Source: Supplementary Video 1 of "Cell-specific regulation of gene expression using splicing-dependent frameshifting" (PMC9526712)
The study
The authors build gene-delivery vectors in which inclusion or skipping of an alternative exon shifts the reading frame, so one construct can encode two different proteins. They test these vectors in cultured cells and animals.

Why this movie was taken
It tests a plasmid, SLED.CaRPv1, carrying two calcium indicators: green jGCaMP7b, made when the exon is included (intended for excitatory neurons), and red jRGECO1a, made in the default frame (intended for inhibitory neurons). Primary rat neuronal cultures were sparsely transfected and imaged live by confocal microscope with a 10x objective at 2 Hz; 120 frames would be about 1 min. Playback is 7 frames per second. Single panel, no printed clock or scale bar. Colours are not raw fluorescence: both channels were normalised, their per-pixel difference (green minus red) was multiplied by their sum, and the result was shown with a custom colour table. No colour key is printed. Whether bicuculline (which blocks GABA-A receptors) was present is not stated for this movie.

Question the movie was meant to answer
How do the signals of the two indicators behave over time in individual transfected cells, and do cells differ?

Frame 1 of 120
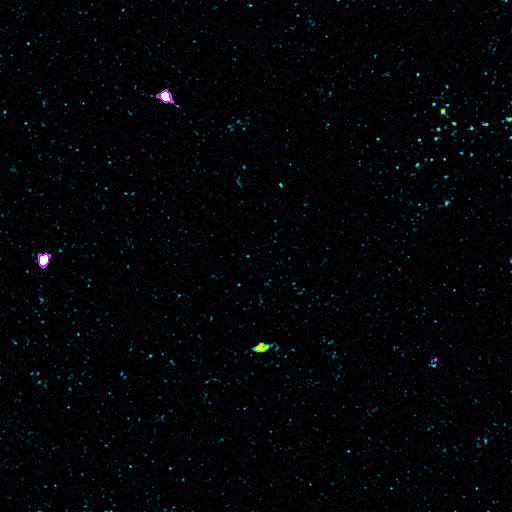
These are living rat neurons in a synaptically connected culture, a few of which carry the SLED.CaRPv1 plasmid. In each transfected cell, the splicing machinery includes or skips the alternative exon, and the resulting reading frame determines how much jGCaMP7b (inclusion) or jRGECO1a (default frame) is made. When a neuron fires, voltage-gated channels admit calcium. The calcium binds calmodulin within either indicator and brightens its fluorophore, and the signal then fades over hundreds of milliseconds or more as calcium is cleared. Imaging at 2 Hz should therefore follow bursts rather than single spikes.

At the start, the transfected cells already differ in indicator balance. Two compact somata, one with short processes, share one strong display state, while a spindle-shaped soma lies on the opposite side of the scale. Without a key, I provisionally read the pair as jRGECO1a-dominant and the spindle-shaped cell as jGCaMP7b-dominant. A faint body nearby shows both states. The scattered puncta could be neurites, debris or amplified background.

Splicing bias suggests, but does not prove, inhibitory or excitatory identity. One frame cannot separate expression from calcium, particularly as jGCaMP7b is known for bright resting fluorescence, so activity must be judged from changes over time.

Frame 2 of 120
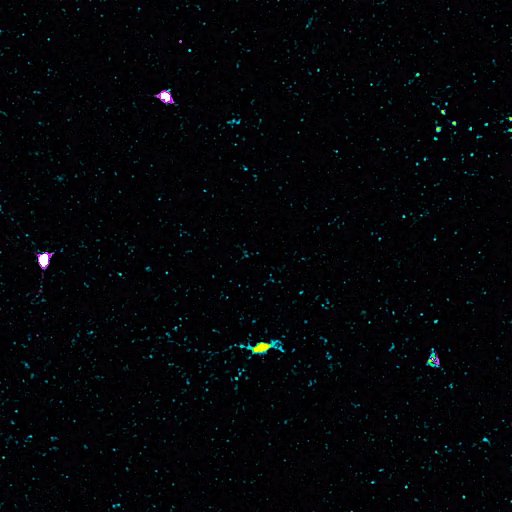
The spindle-shaped neuron probably fired a burst in this half second, and the mixed cell and one of the two provisionally jRGECO1a-dominant neurons appear to have joined it. Calcium entering through voltage-gated channels would brighten whichever indicator each cell carries. The spindle cell's soma signal strengthens and fills in, and its neurites, barely detectable before, now show on both sides. They cannot have grown that fast; more likely, calcium-bound indicator (provisionally jGCaMP7b) lifted existing processes above background. The mixed body becomes a clear triangular soma with both display states. If it makes both indicators in near balance, a shared calcium rise would amplify small local differences of either sign.

The jRGECO1a-dominant neuron near the edge of the field responds too: the saturated core of its soma enlarges by about a third and short processes appear. The other, upper one keeps its core size and its trailing process fades, so it shows no response yet.

Near-simultaneous brightening of three cells suggests shared synaptic drive, but a focus or intensity fluctuation is possible; a subsequent decay would support calcium.

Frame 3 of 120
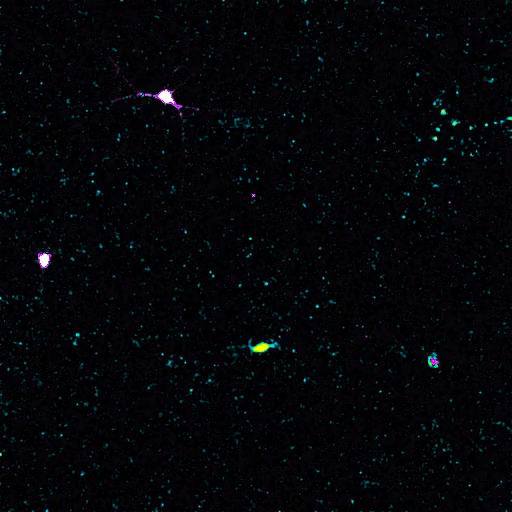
The upper provisionally jRGECO1a-dominant neuron now shows a burst, half a second after the other three cells. Several of its dendrites become visible well away from the soma, too fast for growth, and the saturated core of its soma about doubles in area. Back-propagating action potentials probably opened voltage-gated channels along these branches, and the incoming calcium brightened indicator already there. The edge neuron instead loses its faint processes while its enlarged core holds, so this is not a uniform brightening of that channel, and a field-wide focus shift is unlikely.

The spindle-shaped neuron keeps a strong soma signal while its outer neurites fade, and the mixed cell shrinks a little but remains clear, with its two display states rearranged. Thin processes may clear calcium faster than the soma, though their signal is close to the flickering background. All four transfected cells have therefore responded within about half a second of one another, as expected of a loosely synchronous network burst. The upper cell could have been recruited late, or the confocal scan could have passed it just before the burst began.

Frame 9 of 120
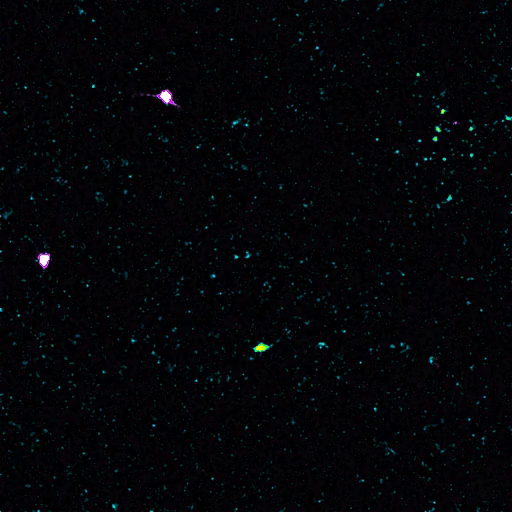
The neurons now appear to be recovering from the burst, with pumps and exchangers clearing calcium and the indicators releasing what they had bound. In the upper provisionally jRGECO1a-dominant neuron, the outer dendrites fade mostly in the first half second, and by about 1.5 s little beyond the soma remains. Thin branches have a large membrane area for their volume, so they probably clear calcium fastest. Short proximal stretches reappear by the end, but this is too slight to call a new burst.

The spindle-shaped neuron has already lost most of its neurites. Its soma's strongest core halves over about 3 s, but the soma stays clearly visible, consistent with bright resting jGCaMP7b. The mixed cell fades unevenly until it barely exceeds background; its flips between display states probably reflect near-balanced signals.

The edge neuron's saturated soma core also contracts by about a third within 1.5 s, so even a saturated soma reports decay through its area. Overlapping decays in all four cells support a shared burst.

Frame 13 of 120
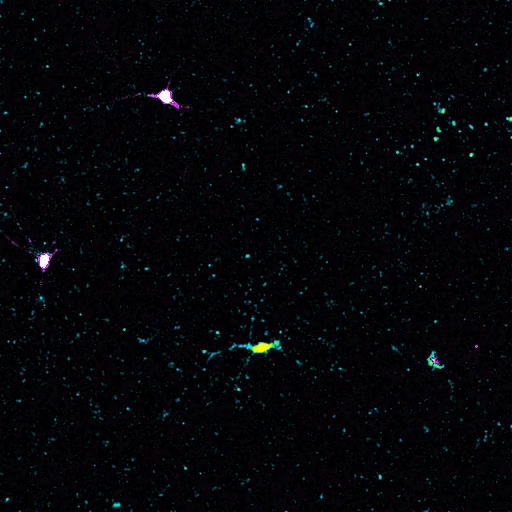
The culture has probably just fired another network burst that recruited all four transfected cells, about 5.5 s after the first. For about 1.5 s they stay near baseline, then within one half-second step they all respond. The spindle-shaped neuron's soma strengthens and a branched process lights up beside it. Both provisionally jRGECO1a-dominant neurons reveal dendrites and larger saturated soma cores. The mixed cell regains a clear body, with one indicator dominating its rim and the other its core, as expected if it carries both.

In cultured networks, recurrent glutamatergic synapses commonly drive such bursts in excitatory and inhibitory neurons alike, so the two splicing outcomes can report one shared event. A focus or illumination jump is less likely because the scattered puncta do not brighten together. The quiet interval and renewed joint response favour recurring, loosely synchronous bursts over independent firing, though 2 Hz sampling cannot show which cell led.

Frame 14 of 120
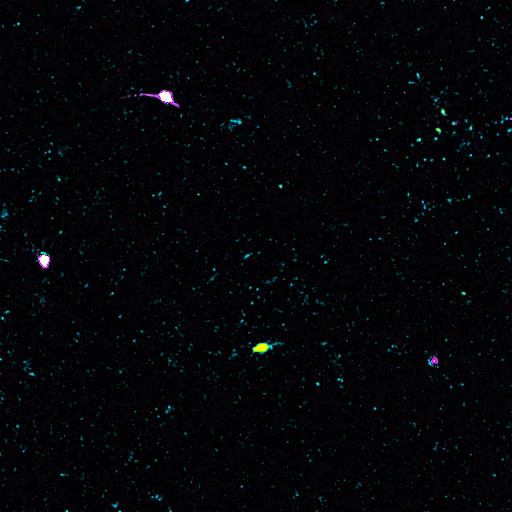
The burst has probably ended, and the neurons are clearing its calcium, but unevenly. Within half a second the spindle-shaped neuron loses its branched process, while its soma keeps about half of the signal it gained, and the edge jRGECO1a-dominant neuron drops nearly all its dendrites. The upper one keeps a continuous dendrite on one side as finer branches fade, perhaps because that thicker branch clears calcium more slowly or received more.

The mixed cell's presumed jGCaMP7b rim shrinks to fragments, leaving a compact jRGECO1a-dominated core. Faster jGCaMP7b unbinding is an unlikely cause, since it is known as a slow-decaying indicator. More likely, a small change in near-balanced signals flipped the sign of the difference.

Recovery is therefore only partial: the somata remain above their resting level although most branches have gone. Multiplying difference by sum makes dim neurites drop out early, so the branches look faster than they are. A brief focus shift remains possible, but it would not leave this residue in the somata.

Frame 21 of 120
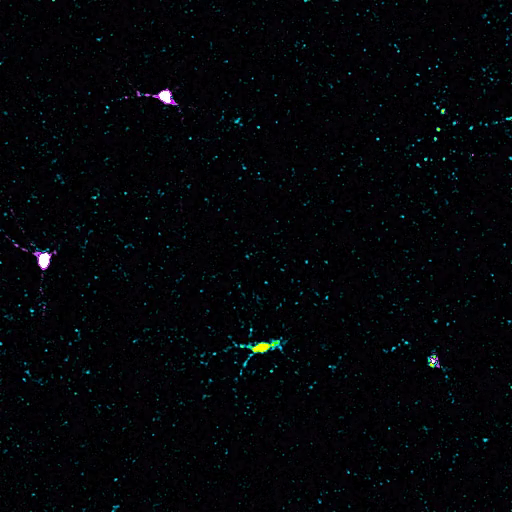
The network has probably fired another burst, about 4 s after the last and after a somewhat shorter gap than the 5.5 s before that one, so recurrent excitation seems to reignite the culture every 4 to 6 s. In between, the cells recover gradually: the upper provisionally jRGECO1a-dominant neuron loses its remaining dendrite over about a second, the spindle-shaped soma keeps shrinking for about 1.5 s, and the mixed cell sinks almost to background. Then, within one half-second step, the spindle-shaped neuron lights up several branches, the mixed cell regains its two-indicator body, and both jRGECO1a-dominant neurons reveal dendrites, most clearly the one near the edge of the field.

This quick rise and slower decline fits rapid calcium entry followed by clearance and unbinding. With its recurrence and the steady neighbouring puncta, it makes the focus shift I allowed for less likely. Cells of either splicing bias join, but display saturation prevents comparing response sizes. Bicuculline could favour such bursting, but its presence is unknown.

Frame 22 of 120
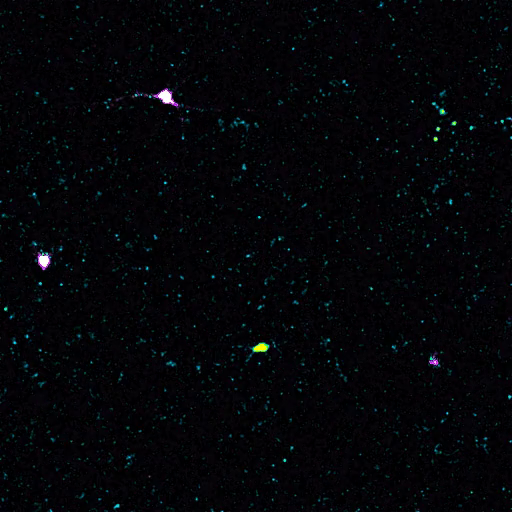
Most of the neurons are probably clearing calcium after the burst, again fastest in their thin processes. Within half a second the spindle-shaped neuron loses nearly all its branches while its soma stays strong, and the jRGECO1a-dominant neuron near the edge of the field loses its dendrites. This repeats the previous burst's course, supporting a real transient, although the display's suppression of dim signals exaggerates its speed.

The upper jRGECO1a-dominant neuron lags: its saturated soma core is still enlarging slightly, its long dendrite thins but persists, and a faint process appears on the opposite side. Prolonged firing, or a scan that caught this cell earlier in the burst than the others, could explain this.

The mixed cell again loses its jGCaMP7b-dominated patches and is left mostly jRGECO1a-dominated. Because the shift has repeated in the same direction, my explanation of a chance sign flip is weaker; jGCaMP7b may gain more at the peak and so lose more afterwards. Yet jGCaMP7b-dominant spots now appear along the upper cell's dendrite, so one kinetic difference cannot explain everything; overlapping neurites or a little jGCaMP7b in that cell are possible.

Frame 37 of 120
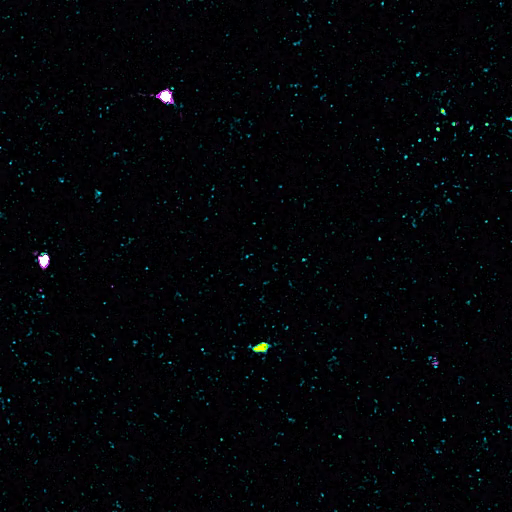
The network has probably fired another burst after its longest pause so far, and its neurons are again clearing calcium. My earlier 4 to 6 s cycle was slightly too regular, as this burst begins about 6.5 s after the last. Variable recovery of depleted synapses or of excitability could set the gap.

During the pause the spindle-shaped neuron's soma dims further over several seconds, so part of the brightness I attributed to resting jGCaMP7b was probably calcium left from earlier bursts. The jRGECO1a-dominant somata also lose some of their saturated area, and the mixed cell nearly vanishes.

About 1.5 s before the current frame, the spindle cell's soma, the edge neuron's soma and the mixed cell strengthen. Half a second later the spindle cell's processes are clearer and the upper cell's soma and dendrites join, the same lag as in the first burst. All are now fading. The mixed cell again gains jGCaMP7b-dominated patches during the burst and loses most of them afterwards, which strengthens the case that its two indicators respond differently, although the near-zero difference still makes it sensitive to noise.

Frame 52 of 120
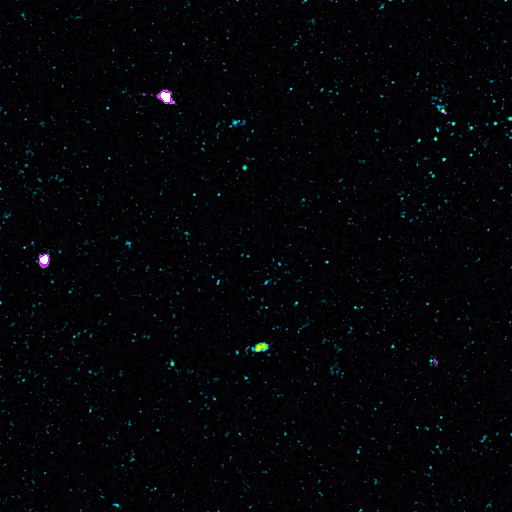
The network has probably fired another burst about halfway through this interval, about 4.5 s after the previous one began. All four transfected cells respond in one frame: the upper jRGECO1a-dominant neuron's saturated soma core roughly doubles and its dendrites light up, the edge neuron's soma enlarges and shows a few fine processes, the spindle-shaped neuron's soma strengthens with short processes, and the mixed cell shows a jGCaMP7b-dominated rim around a jRGECO1a-dominated core. The upper cell shows no lag this time. The mixed cell's rim may have begun to appear half a second earlier, but its signal is noisy.

Calcium then clears over about 1.5 to 2 s, and the cells stay quiet for the rest of the interval. The spindle soma shrinks slightly and levels off, so the remaining signal probably reflects resting jGCaMP7b near its calcium floor.

The upper neuron often shows a short proximal process between bursts, so I credited slow clearance too readily for its lingering dendrite: that stretch may simply hold enough indicator to show at rest. Small jGCaMP7b-dominated patches also come and go in the mixed cell during the quiet time, so noise contributes to its changes.

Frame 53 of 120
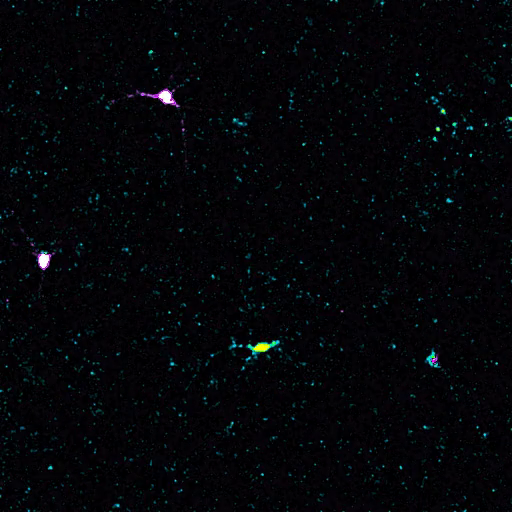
The network has probably fired another burst, about 5 s after the last, a gap close to the one before it. Recovered transmitter stores and excitability could let a little spontaneous firing ignite recurrent excitation again. Within one half-second step, calcium apparently rises in all four transfected cells. The spindle-shaped neuron's soma strengthens and its processes light up on both sides. The upper jRGECO1a-dominant neuron's short resting process becomes a long dendrite and a second, beaded one appears, while the edge neuron shows fine dendrites. The background puncta do not brighten together, again favouring firing over a focus shift.

The mixed cell again gains a jGCaMP7b-dominated margin, far larger than its patches between bursts, so noise alone now looks unlikely. jRGECO1a-dominated spots at its core also strengthen, so both indicators may be responding. jGCaMP7b need not respond more strongly, because multiplying by the summed signal could lift a small existing jGCaMP7b excess into view.

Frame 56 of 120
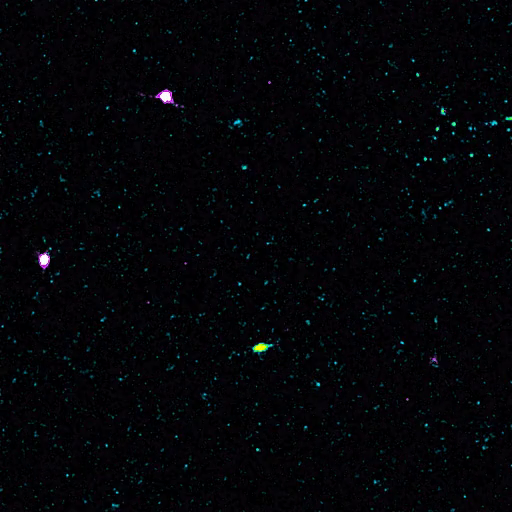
The burst seems to be over, and all four neurons are clearing calcium over about 1.5 s, thin processes first. The spindle-shaped neuron loses most branches within half a second, but its soma shrinks only slightly. The upper jRGECO1a-dominant neuron drops its beaded dendrite at once, whereas the longer one shortens step by step to its resting stub. The edge neuron's fine dendrites vanish early, and its saturated soma area then contracts modestly. This graded return fits pumps and exchangers emptying each cell at its own pace, although the display hastens the loss of dim branches.

The mixed cell's jGCaMP7b-dominated margin collapses first, briefly exposing more jRGECO1a-dominated core, which then also fades. Because jGCaMP7b is the slower-decaying indicator in other work, faster unbinding is again a poor explanation. The thin margin may simply clear calcium sooner. Some of the persistent core could also be jRGECO1a trapped in lysosomes, as reported in other neurons, but this resolution cannot show that.

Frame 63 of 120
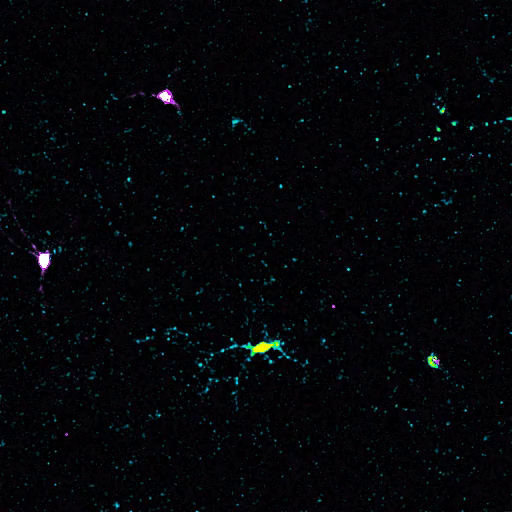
The network has probably fired again, about 5 s after its last burst. The three latest gaps are all 4.5 to 5 s, so the rhythm is fairly steady for now. Partial recovery of synapses and excitability may set the minimum wait, with chance spontaneous firing then restarting recurrent excitation.

The neurons sit near baseline until the final half-second step, when calcium apparently enters all four. The spindle-shaped neuron's soma strengthens and a wide arbor lights up, while the edge neuron's soma enlarges and several dendrites emerge. The upper jRGECO1a-dominant neuron extends its resting process only modestly, perhaps because it fired less or, if the confocal scan runs downward, was imaged earlier in the burst.

The mixed cell again gains a jGCaMP7b-dominated crescent around strengthened jRGECO1a-dominated spots, so the burst repeatedly shifts its balance in the same direction. Between bursts its jRGECO1a-dominated core nearly vanished in some frames and returned in others, so the persistent core I linked to lysosomal trapping is poorly supported.

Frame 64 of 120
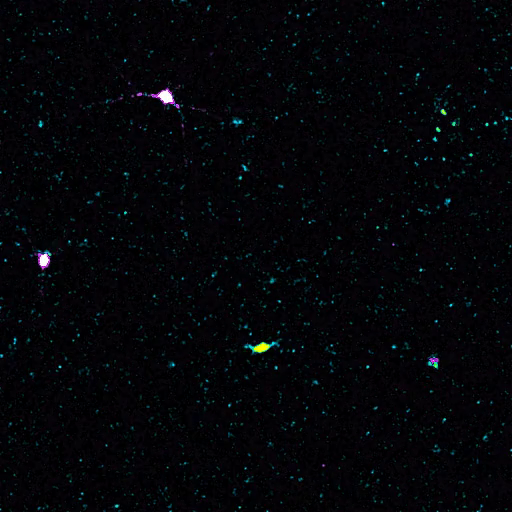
The burst is passing at different times in different cells: the upper jRGECO1a-dominant neuron is still gaining calcium signal while the other three are already losing theirs. Its beaded dendrite lengthens, and thin processes appear on the opposite side and below the soma. My suggestion that it fired less is therefore unlikely; its response simply showed up later.

Late synaptic recruitment or prolonged firing could cause this. So could a downward scan that passed this cell just before the burst began, so 2 Hz frames cannot establish true firing order. The same offset could explain part of its lingering dendrites after earlier bursts, which I attributed to slow clearance.

Elsewhere, the spindle-shaped neuron loses its wide arbor while its soma stays strong, and the edge neuron loses most of its dendrites. These opposite changes argue against a field-wide focus shift. The mixed cell's jGCaMP7b-dominated crescent breaks into fragments beside jRGECO1a-dominated spots, repeating its usual post-burst course.

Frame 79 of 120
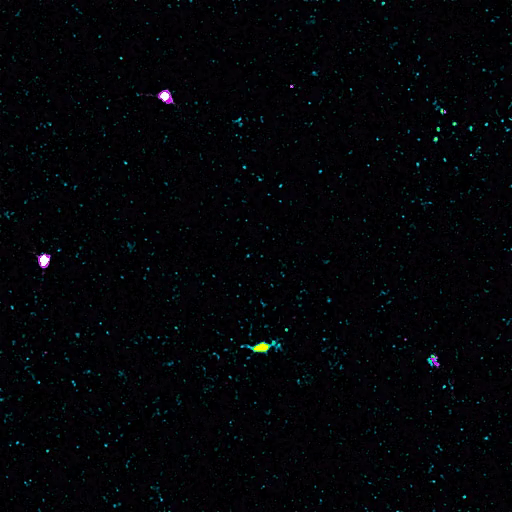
The culture probably fired a small extra burst soon after the last one, and the lower cells now seem to be entering another. About 1.5 s in, all four neurons have largely lost their dendritic signal. A second later, the spindle-shaped neuron's short processes and the mixed cell's body return with a slightly larger edge-neuron soma, and the upper jRGECO1a-dominant neuron's dendrite strengthens over the following second. If this was a burst, the gap of about 3 s is the shortest yet; incompletely refilled synapses could explain its weakness, though a single case cannot test that.

Calcium then clears over several seconds. The spindle cell's soma shrinks and dims, and the upper neuron's saturated core contracts.

In the current frame, about 5 s after the small burst, the spindle cell regains its soma signal and processes, and the mixed cell its jGCaMP7b-dominated patches, while the edge neuron stays quiet and the upper neuron keeps only its resting stub. Since the upper cell usually holds its dendrites after bursts, this looks like an onset rather than a tail: either it is recruited late or the scan passed it first.

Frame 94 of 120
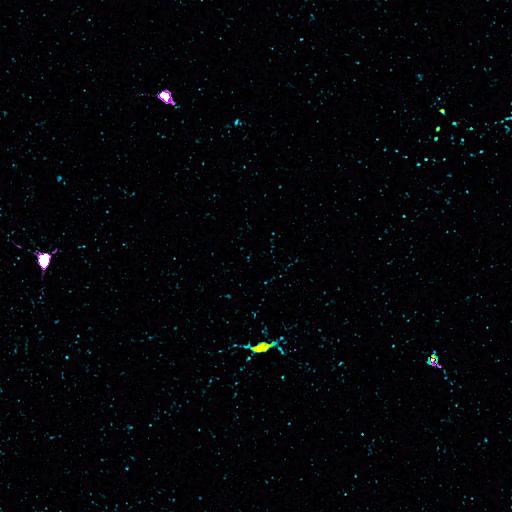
The network has probably fired again after a rest of about 7.5 s, its longest so far. The earlier onset was real: half a second after it, the upper jRGECO1a-dominant neuron showed dendrites on both sides and the edge neuron's soma and processes lit up too, then both faded. All four cells next cleared calcium, with the spindle-shaped neuron's soma shrinking for roughly 4 s before levelling off and the mixed cell sinking to a faint jRGECO1a-dominated remnant.

Now the spindle cell's branches, the edge neuron's dendrites and the mixed cell return, while the upper neuron shows little beyond its resting stub. At the previous onset the edge neuron was also quiet. A downward scan crossing the culture mid-onset would produce just this order, so late recruitment of the upper cell looks less likely, though it is not excluded.

The mixed cell's core now reaches strong jRGECO1a dominance inside a jGCaMP7b-dominated ring, the best evidence yet that both indicators respond to the same burst.

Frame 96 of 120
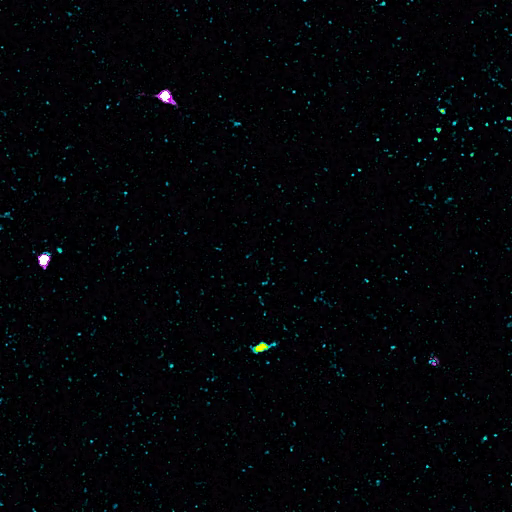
The burst that began in the lower and edge neurons now shows in the upper jRGECO1a-dominant neuron, half a second later and while the others are already clearing calcium. Its soma signal enlarges and short processes strengthen on both sides, then mostly recede by the current frame. This one-frame lag repeats an earlier burst and is what a downward scan would produce if activity began partway through a frame, although a brief synaptic delay would look the same.

The spindle-shaped neuron loses most of its branches in the first half second and keeps a strong, slightly smaller soma signal. The edge neuron's dendrites fade to traces, then disappear.

In the mixed cell, the strong jRGECO1a-dominated core collapses along with the jGCaMP7b ring, leaving faint jGCaMP7b-dominated patches before jRGECO1a-dominated spots return. My earlier picture of the jGCaMP7b-dominated margin always going first was therefore too general. With both signals falling toward balance, their difference cannot reveal which indicator decays faster.

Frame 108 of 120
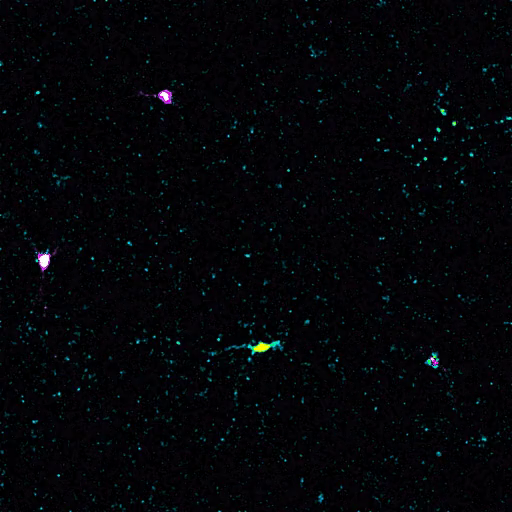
The network has probably fired twice in this interval, about 3.5 s apart. The first burst comes about 3.5 s after the previous one and involves all four transfected cells in one frame: the upper jRGECO1a-dominant neuron's saturated core roughly doubles and its dendrites lengthen on both sides, the edge neuron's soma enlarges, the spindle-shaped neuron's soma strengthens with short processes, and the mixed cell regains a jGCaMP7b-dominated margin around jRGECO1a-dominated spots. The cells then clear this calcium over about 2 s. Two such short gaps after a 7.5 s rest show how variable the rhythm is.

In the current frame the spindle-shaped neuron lights up processes on both sides of a strengthened soma, and the edge neuron sends fine dendritic signal above and below its own. The mixed cell regains jRGECO1a-dominated spots within a jGCaMP7b-dominated margin, again suggesting that both indicators respond. The upper neuron shows little beyond its resting stub, with a contracted saturated core. Since it joined the first burst without delay, its absence here fits a downward scan that passes it just before calcium rises, though variable recruitment order is possible.

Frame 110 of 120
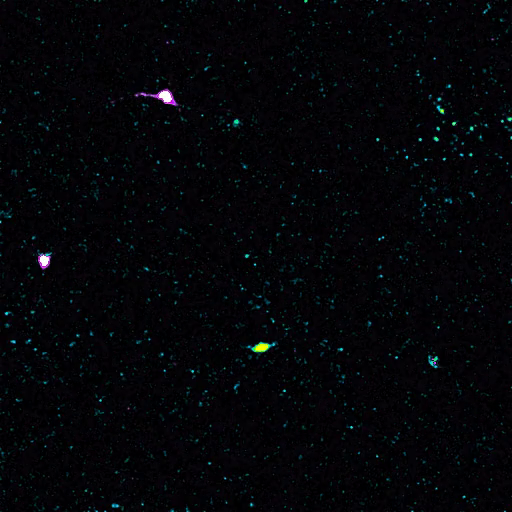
The burst has reached the upper jRGECO1a-dominant neuron's signal, half a second after the other three, which are already clearing calcium. Its saturated soma core enlarges and a wide arbor appears, with a beaded dendrite on one side and fine processes on the other side and below. The finest branches fade in the next half second, leaving a thick proximal dendrite. This neuron was therefore strongly recruited, only registered late, and it lit up in the same frame as the others in some earlier bursts. Variable burst timing within a downward scan explains both patterns simply, though its recruitment order could also vary.

The spindle-shaped neuron loses its branches over the same second while its jGCaMP7b soma stays strong, and the edge neuron's dendrites vanish. In the mixed cell, the jRGECO1a-dominated spots shrink while a fainter jGCaMP7b-dominated rim remains. That suits slower jGCaMP7b decay, but earlier bursts went the other way, so the difference display still cannot rank the two indicators.

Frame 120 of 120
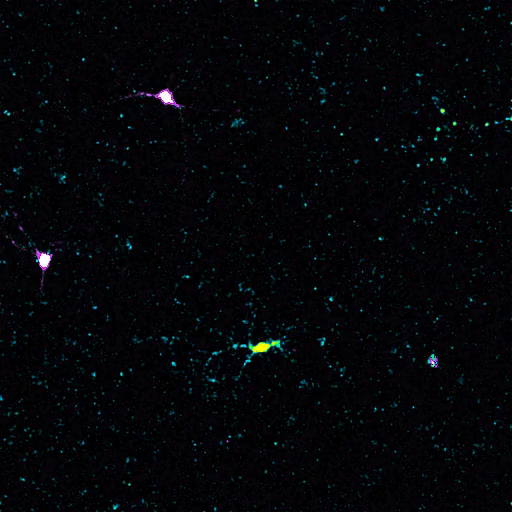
The network has probably fired a final burst, about 6 s after the last, and this time all four transfected neurons show it in the same frame. The spindle-shaped neuron regains a strong soma signal and a wide arbor, the edge neuron lights dendrites above and below its soma, and the upper neuron shows processes on both sides plus a fine one below. All four were near rest half a second earlier, so the upper neuron's lag is not fixed, which supports variable burst timing within the scan.

Between bursts, calcium cleared over 2 to 3 s: the spindle soma shrank, and the upper cell's saturated core contracted. The mixed cell lost its jGCaMP7b-dominated rim within about a second, leaving faint jRGECO1a-dominated spots, so the slower jGCaMP7b decay I suggested did not hold.

Across the minute, the three strongly biased cells never switched their dominant indicator yet shared bursts, suggesting stable splicing differences within one active network; cell identity remains untested.

